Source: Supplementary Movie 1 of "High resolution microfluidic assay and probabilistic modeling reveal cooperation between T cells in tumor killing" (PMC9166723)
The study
The authors grow small 3D tumour spheroids from mouse B16 melanoma cells, one per Matrigel droplet, in an array of droplets held in a microfluidic chip. They add cytotoxic CD8+ T cells by merging each droplet with a second, smaller droplet, then use time-lapse imaging and probabilistic modelling to study T cell behaviour and spheroid fate. The T cells are OT-1 cells, whose receptor recognises an ovalbumin peptide.

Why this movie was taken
It shows representative droplets side by side. It is a montage of 12 droplets (4 columns, 3 rows), each with one spheroid. The text points to B16 cells expressing ovalbumin (B16-OVA), but the caption does not state the line for each panel. Grey is bright field (spheroid and droplet); green is GFP, carried by the T cells. There is no cell death marker. The number of T cells added varies between droplets; numbers per panel are not given. Imaging is in a single plane, 20x objective, so cells can be out of focus. Stated interval 2 min (about half of the frames in the file are repeats); printed clock 00:00 to 22:28 (h:min). Scale bar 100 µm.

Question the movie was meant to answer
How do the T cells move and where are they over time, what happens to each spheroid, and do the droplets differ?

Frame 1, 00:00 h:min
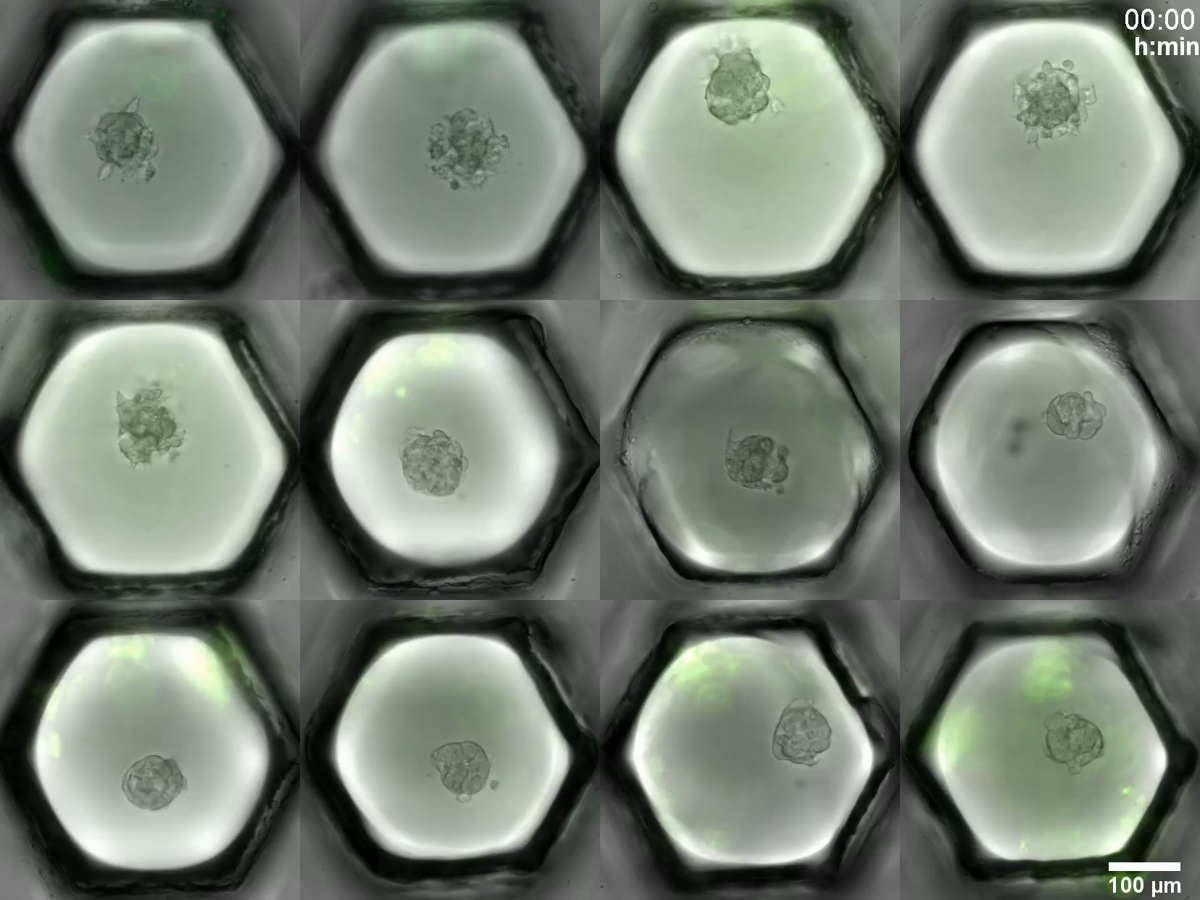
Each droplet is a small, closed encounter between a tumour and its killers. B16 melanoma cells, held together by cell-cell adhesion, form one spheroid in Matrigel, and GFP-carrying OT-1 CD8+ T cells arrive from a second, merged droplet. To act, a T cell must crawl through the matrix, touch a tumour cell and recognise ovalbumin peptide on MHC class I. In other work, recognition makes the T cell stop, form a synapse and release perforin and granzymes. The experiment asks whether T cells find the spheroid, whether they stay, and whether enough accumulate to break it up.

At the start the two populations are still largely apart. The spheroids are intact, roughly 80–100 µm across, and none carries a clear T cell on its surface. In the bottom row, GFP is mostly in blurred patches near the droplet margins, so those T cells probably lie in clusters outside the focal plane, close to where they entered. A few sharper cells appear in the second droplet of the middle row and the last of the bottom row. Elsewhere GFP is faint haze, which cannot be counted as cells.

The tumours also differ: most top-row spheroids, and the first in the middle row, extend pointed cells into the gel, suggesting matrix invasion, while the bottom-row spheroids are compact and smoother.

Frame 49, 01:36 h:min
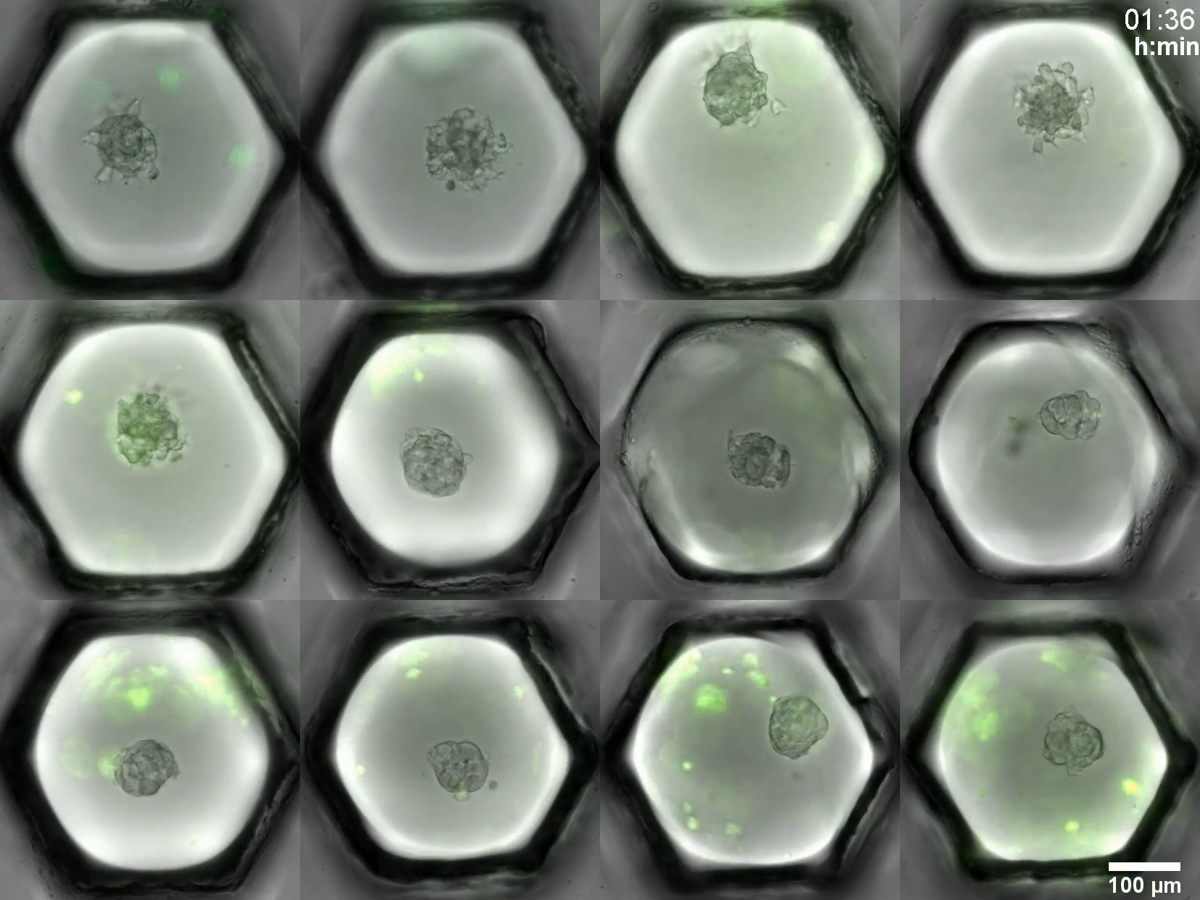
The T cells are now dispersing from where they entered and searching the gel, and a few have reached tumours. In the third bottom-row droplet, the blurred patch has partly given way to separate cells, some strung out toward the spheroid, which supports the earlier reading of an out-of-focus cluster.

Arrival does not guarantee staying. In the second middle-row droplet, what looks like one T cell travels from near the margin to the spheroid edge in about half an hour (roughly 2–3 µm/min), skirts it, then moves away by 01:04. It probably failed to receive a lasting stop signal, although it may have passed above or below the tumour.

In the first middle-row droplet, GFP has built up over the spheroid since about 01:04, but as broad soft halos wider than a cell, so these T cells are probably above or below the tumour rather than attached to it. A small signal also lies on the fourth spheroid of that row. The top-row spheroids show no clear contact. All twelve tumours remain cohesive, so there is no visible breakup yet.

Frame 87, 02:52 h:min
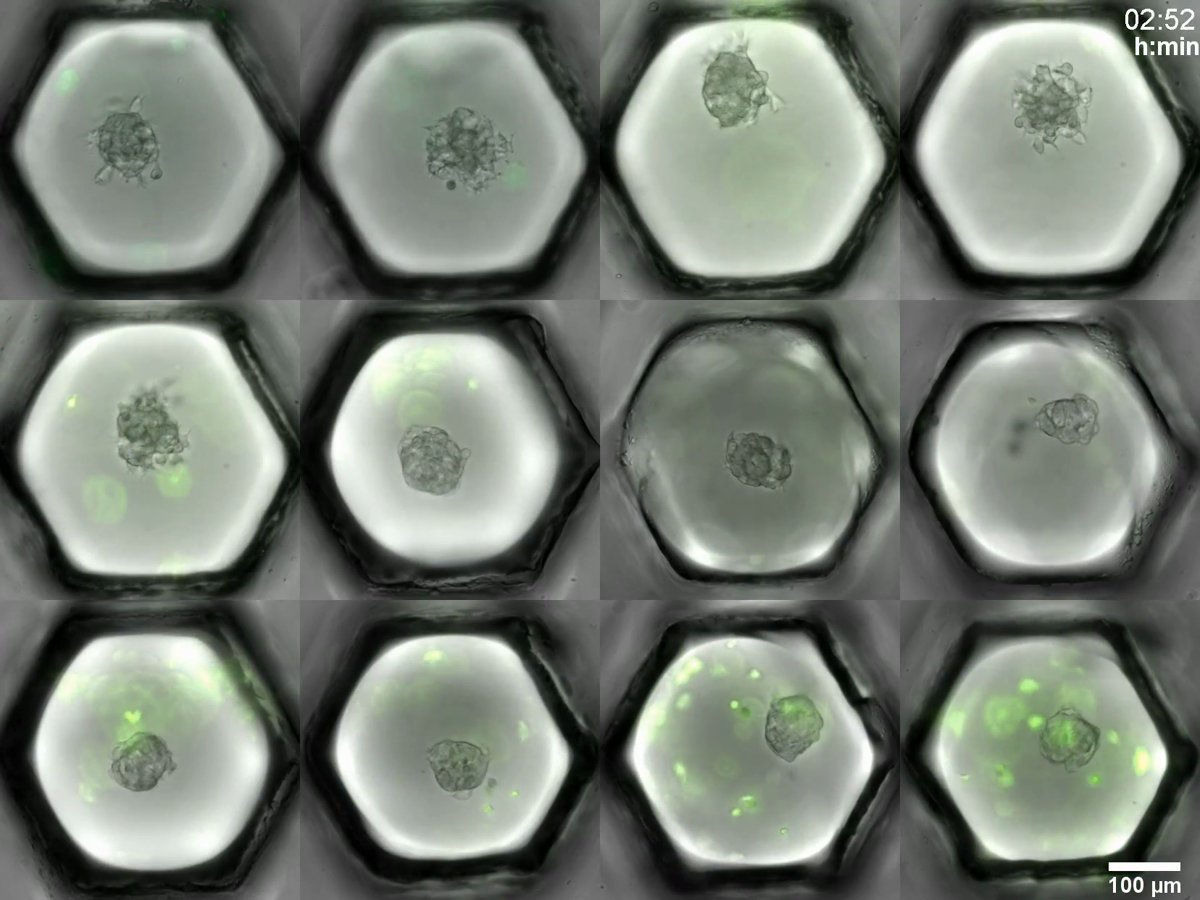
The T cells are still mostly searching, and some pass a tumour without stopping. In the last top-row droplet, one T cell runs from the margin to the spheroid by 02:16 and emerges beyond the far side by 02:28, covering about 200 µm at roughly 7 µm/min. It blurs as it crosses and never slows, so it probably crawled above or below the tumour and read no antigen. In the first middle-row droplet, the GFP over the tumour leaves its lower edge after about 02:00 and becomes blurred discs in the gel, again T cells outside the focal plane that did not stay. The signal on the fourth spheroid of that row has also gone.

Where T cells are plentiful, dispersal makes encounters likelier. In the last two bottom-row droplets separate cells keep appearing in the gel, and by 02:52 GFP overlies both tumours. Whether these cells are bound by antigen recognition or just overlapping in projection is unresolved. All spheroids remain cohesive, so nothing yet shows effective killing.

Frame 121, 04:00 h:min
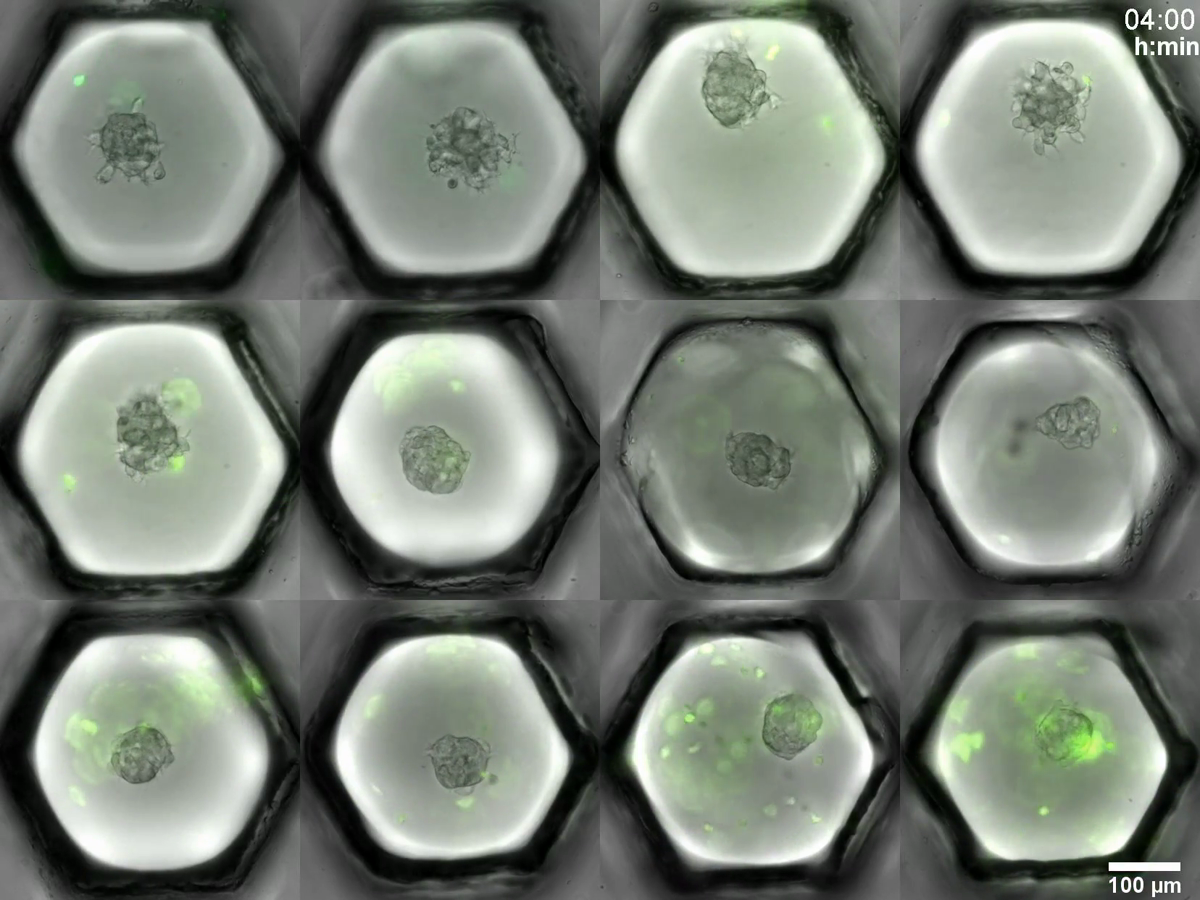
In the most T-cell-rich droplet, the last of the bottom row, T cells move onto the tumour as a group. A tight cluster that had collected at the droplet margin leaves it at about 03:00 and travels some 50 µm in 45 min (about 1.2 µm/min, slower than single T cells), brightening as it goes. By 04:00 it spreads along the tumour's flank, with GFP over much of the spheroid. A second aggregate on the far side, blurred before, is sharp by about 03:28, so part of its apparent condensation is a change of focus. Activated T cells can adhere to each other through LFA-1 and ICAM-1, and in other systems T cells that meet antigen recruit others with CCL3 and CCL4 (PMC7669268). Either could act here; the movie cannot separate them. In the neighbouring droplet, T cells stay scattered, though GFP persists over one side of the tumour.

Some contacts now last longer even where T cells are few. One T cell remains beside the last top-row spheroid from about 03:28, held at the tip of a protruding tumour cell, and GFP stays at the lower edge of the first middle-row tumour for roughly as long, consistent with a stop signal but not proof of recognition. All spheroids remain cohesive.

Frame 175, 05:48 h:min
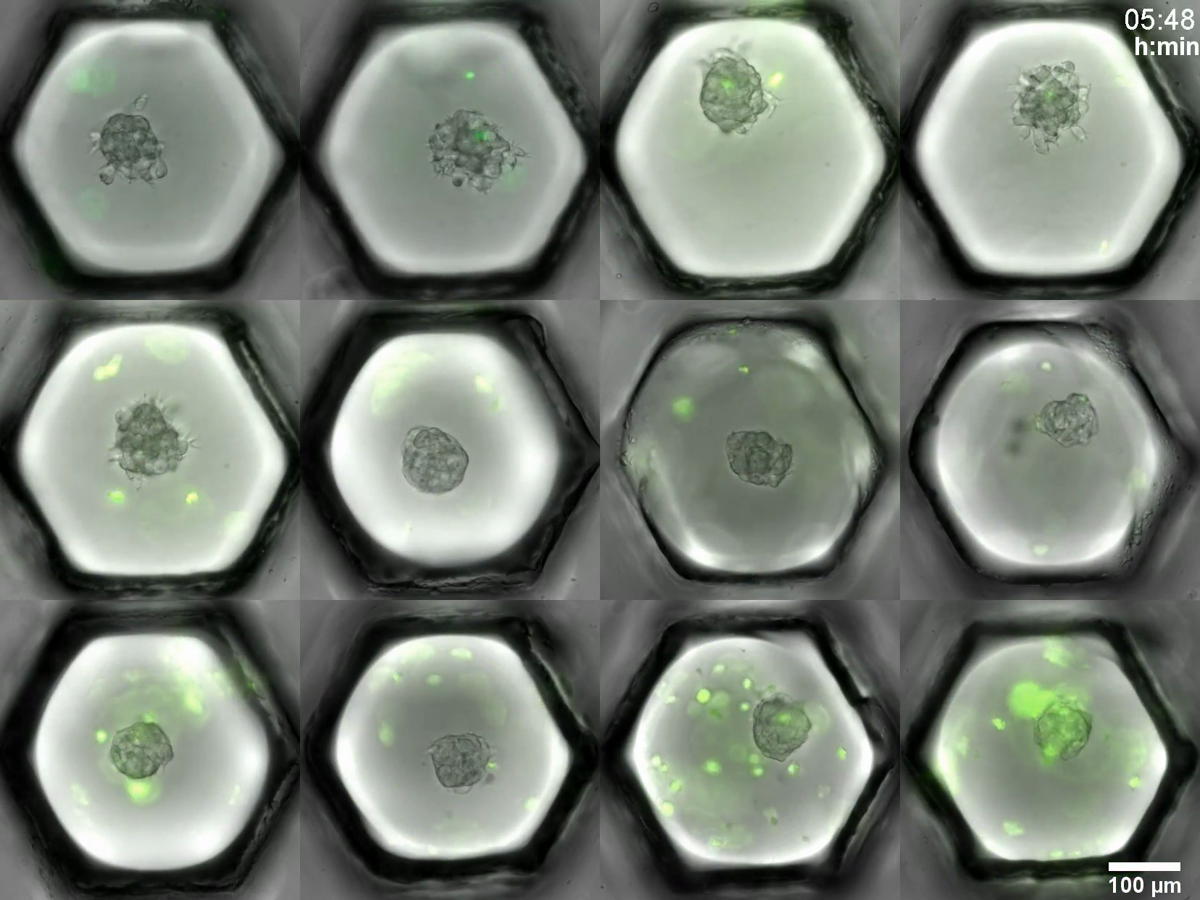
In the most T-cell-rich droplet, the last of the bottom row, the T cells stay with the tumour but keep moving as a group. Their GFP shifts from one flank across the spheroid (04:16–04:56), then gathers into a large cluster against the opposite side by 05:28, with more GFP along the lower edge at 05:48. The cluster at the margin disperses meanwhile. T cell–T cell adhesion, with or without local chemokine, would keep such a swarm together. Its mobility argues against every cell being held in a fixed synapse.

Number alone does not ensure gathering: next door, plentiful T cells stay scattered and most GFP leaves the tumour, so the contact I called persistent was temporary.

Sparse T cells can also stay. One reaches the second top-row spheroid by 04:36 and GFP remains over it at 05:48, and GFP also lingers over the third and fourth. By contrast, the first middle-row tumour loses its contact by 05:28. All spheroids remain cohesive, so killing, if begun, has not disrupted them.

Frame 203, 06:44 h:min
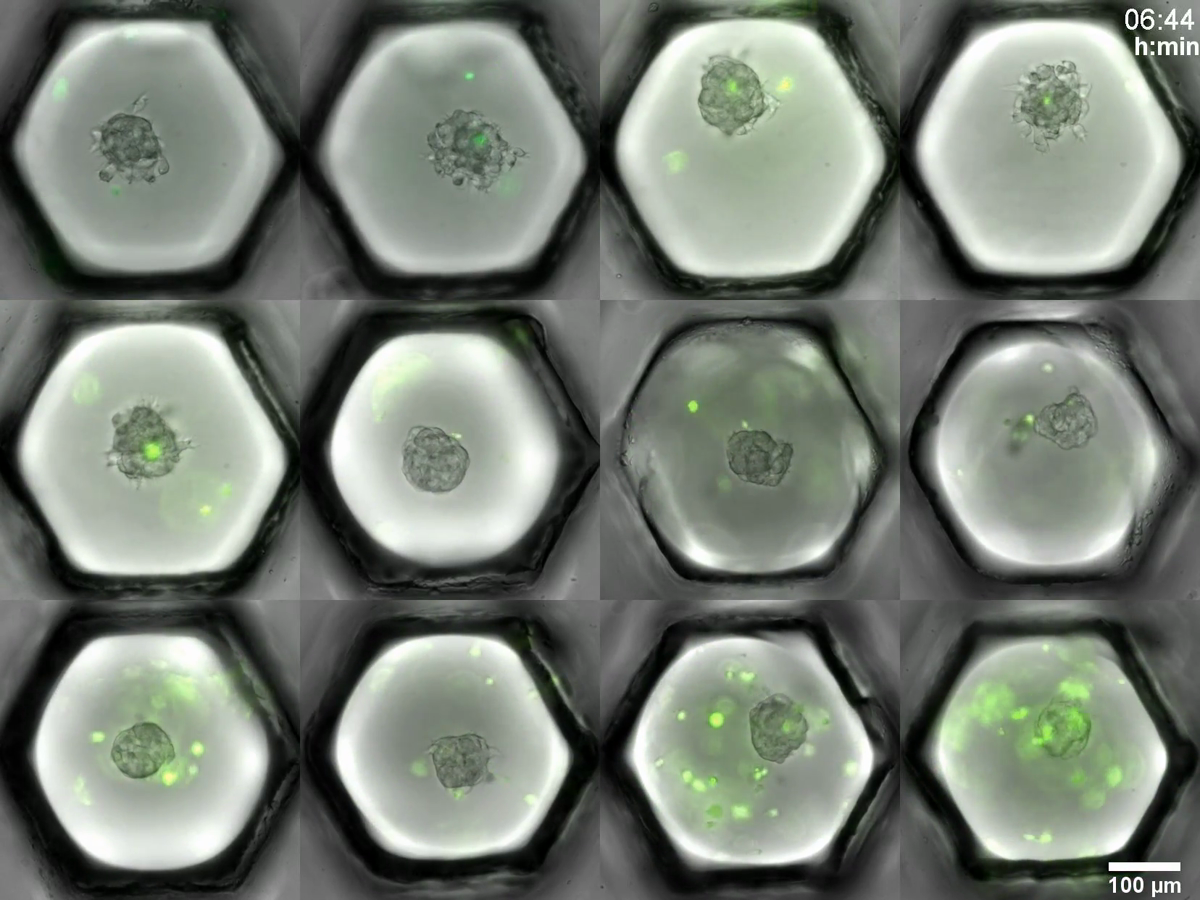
In the most T-cell-rich droplet, the last of the bottom row, the swarm is loosening while some T cells stay with the tumour. The large cluster holds together beside the spheroid until about 06:24, then opens into smaller clumps that spread away by 06:44, with GFP still over the tumour and along its near side. T cell–T cell adhesion therefore looks reversible, and the cells left on the tumour are probably those held by antigen recognition or local adhesion. My earlier picture of one cohesive swarm was too simple.

Elsewhere, searching cells make new contacts. In the first middle-row droplet, T cells from below reach the tumour's side by about 06:32, and bright GFP overlies it by 06:44, so a lost contact can be replaced. In the third, a small T cell touches the upper edge around 06:32.

GFP stays over the second, third and fourth top-row tumours, consistent with retention, although cells above or below would look similar. All spheroids remain cohesive.

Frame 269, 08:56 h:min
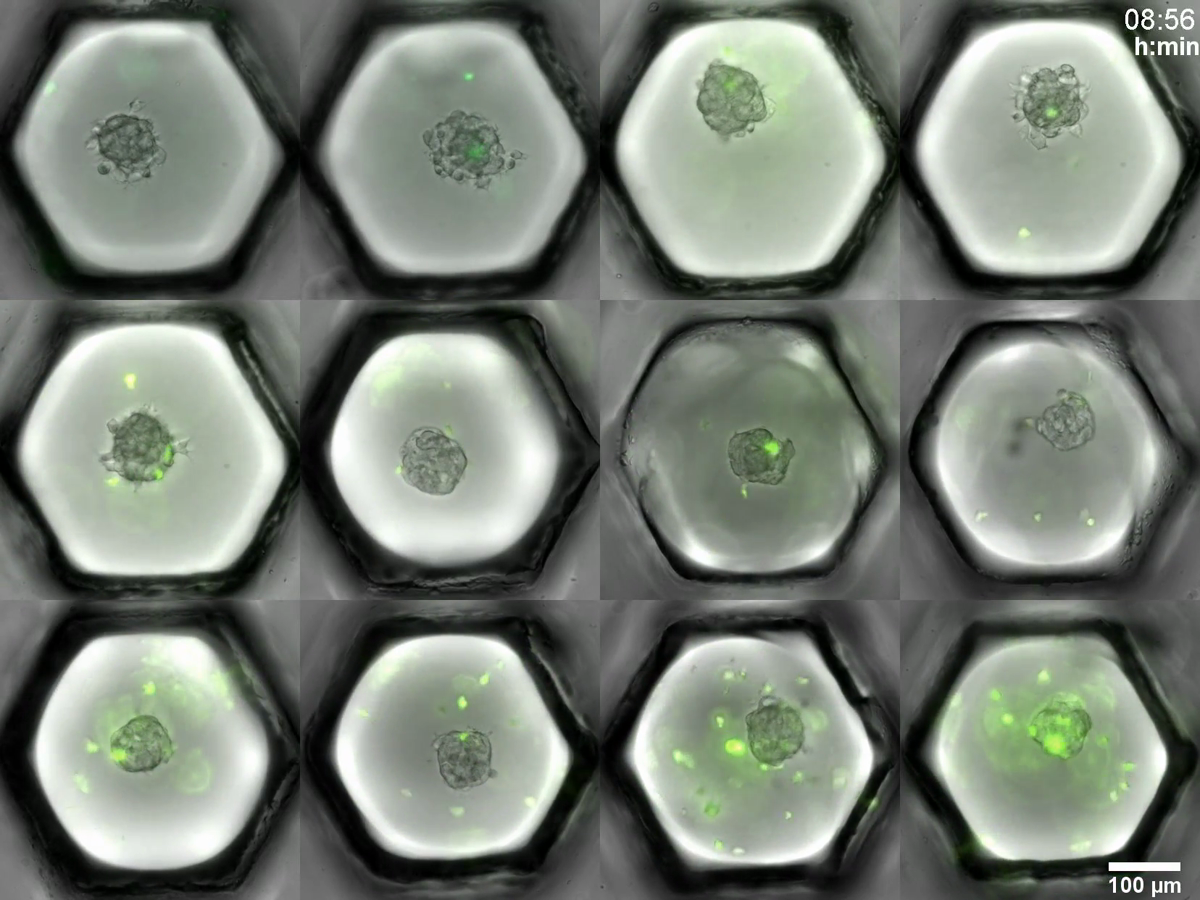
In the most T-cell-rich droplet, the last of the bottom row, T cells are now concentrating on the tumour. From about 07:28 GFP builds up over the spheroid and is brightest there by 07:52–08:12, while the large clumps in the gel thin out. It stays there to 08:56, though its brightest part shifts. The loosening I described was therefore partly a redistribution onto the tumour. Antigen-driven stopping probably holds these cells, perhaps with chemokine recruitment.

A similar capture occurs with few T cells. In the third middle-row droplet, GFP reaches the tumour's upper edge by 07:28, moves over it by 07:52 and remains for about an hour, consistent with slow movement or a durable contact.

Next door to the richest droplet, T cells instead gather into a small cluster beside a largely GFP-free tumour, so clustering does not require attachment. The third top-row tumour has lost most of its GFP, whereas the second and fourth keep theirs. No spheroid has broken up.

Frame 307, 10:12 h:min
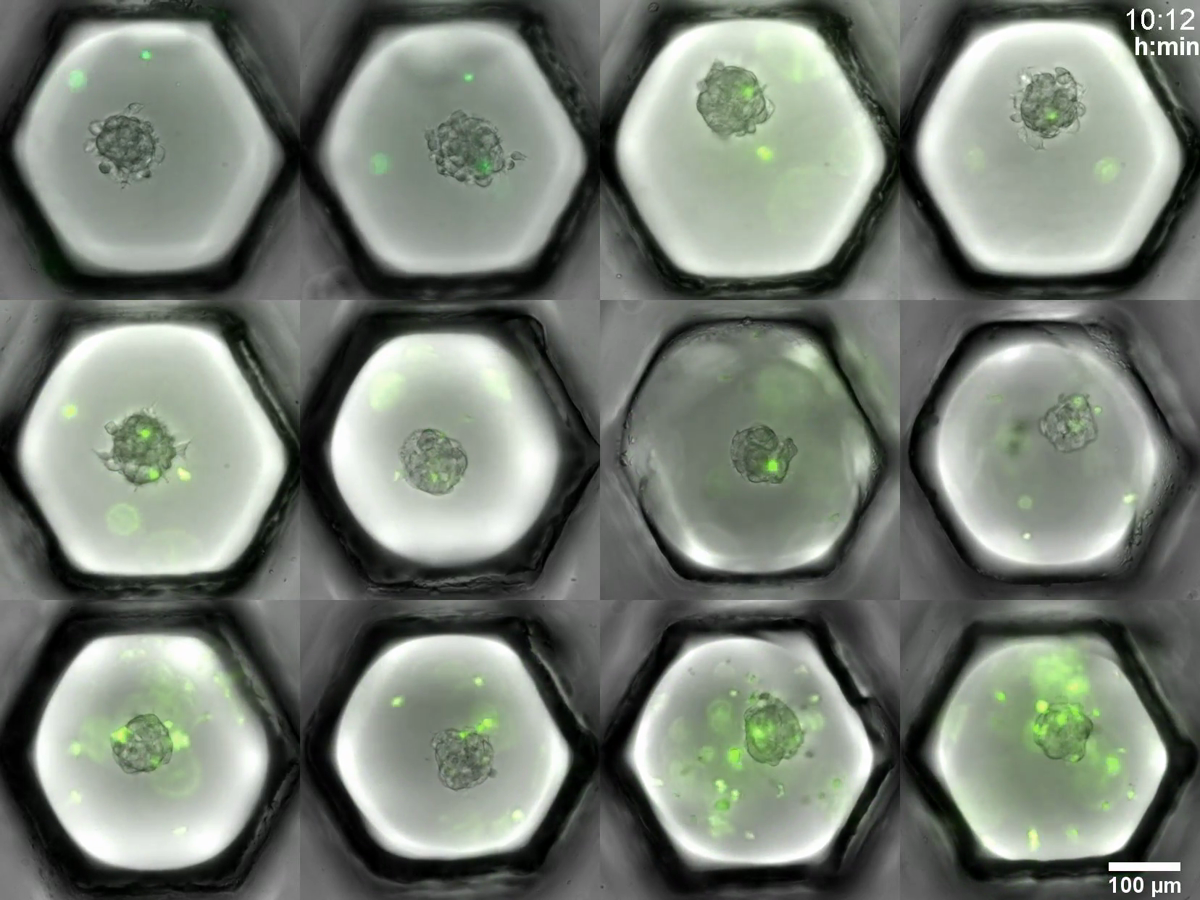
Several tumours now show small, local changes beside T cell contacts. In the third middle-row droplet, the GFP signal slides from the tumour's upper part down its flank to the lower edge (08:56–09:44) and stays there, while a notch deepens between the main body and a lobe of tumour cells that has been present from the start. In the fourth middle-row droplet, a small rounded body stands out from the upper edge from about 09:00, and faint, patchy GFP spreads over the tumour from about 09:36. In the third bottom-row droplet, small bodies lie at the upper edge and a darker one beyond the lower flank. Antigen-driven killing could be loosening cells at these sites, but tumour-cell movement, or T cells with little GFP, could look the same. Without a death marker, the movie cannot decide.

In the last bottom-row droplet, GFP stays concentrated on the tumour until about 09:44, then much of it shifts into a diffuse cloud beyond the upper edge by 10:12. Retention there was therefore less stable than I suggested.

Next door, GFP builds over the previously bare tumour as neighbouring cells spread. In the second bottom-row droplet, T cells gather at the tumour's upper edge. No spheroid has broken up.

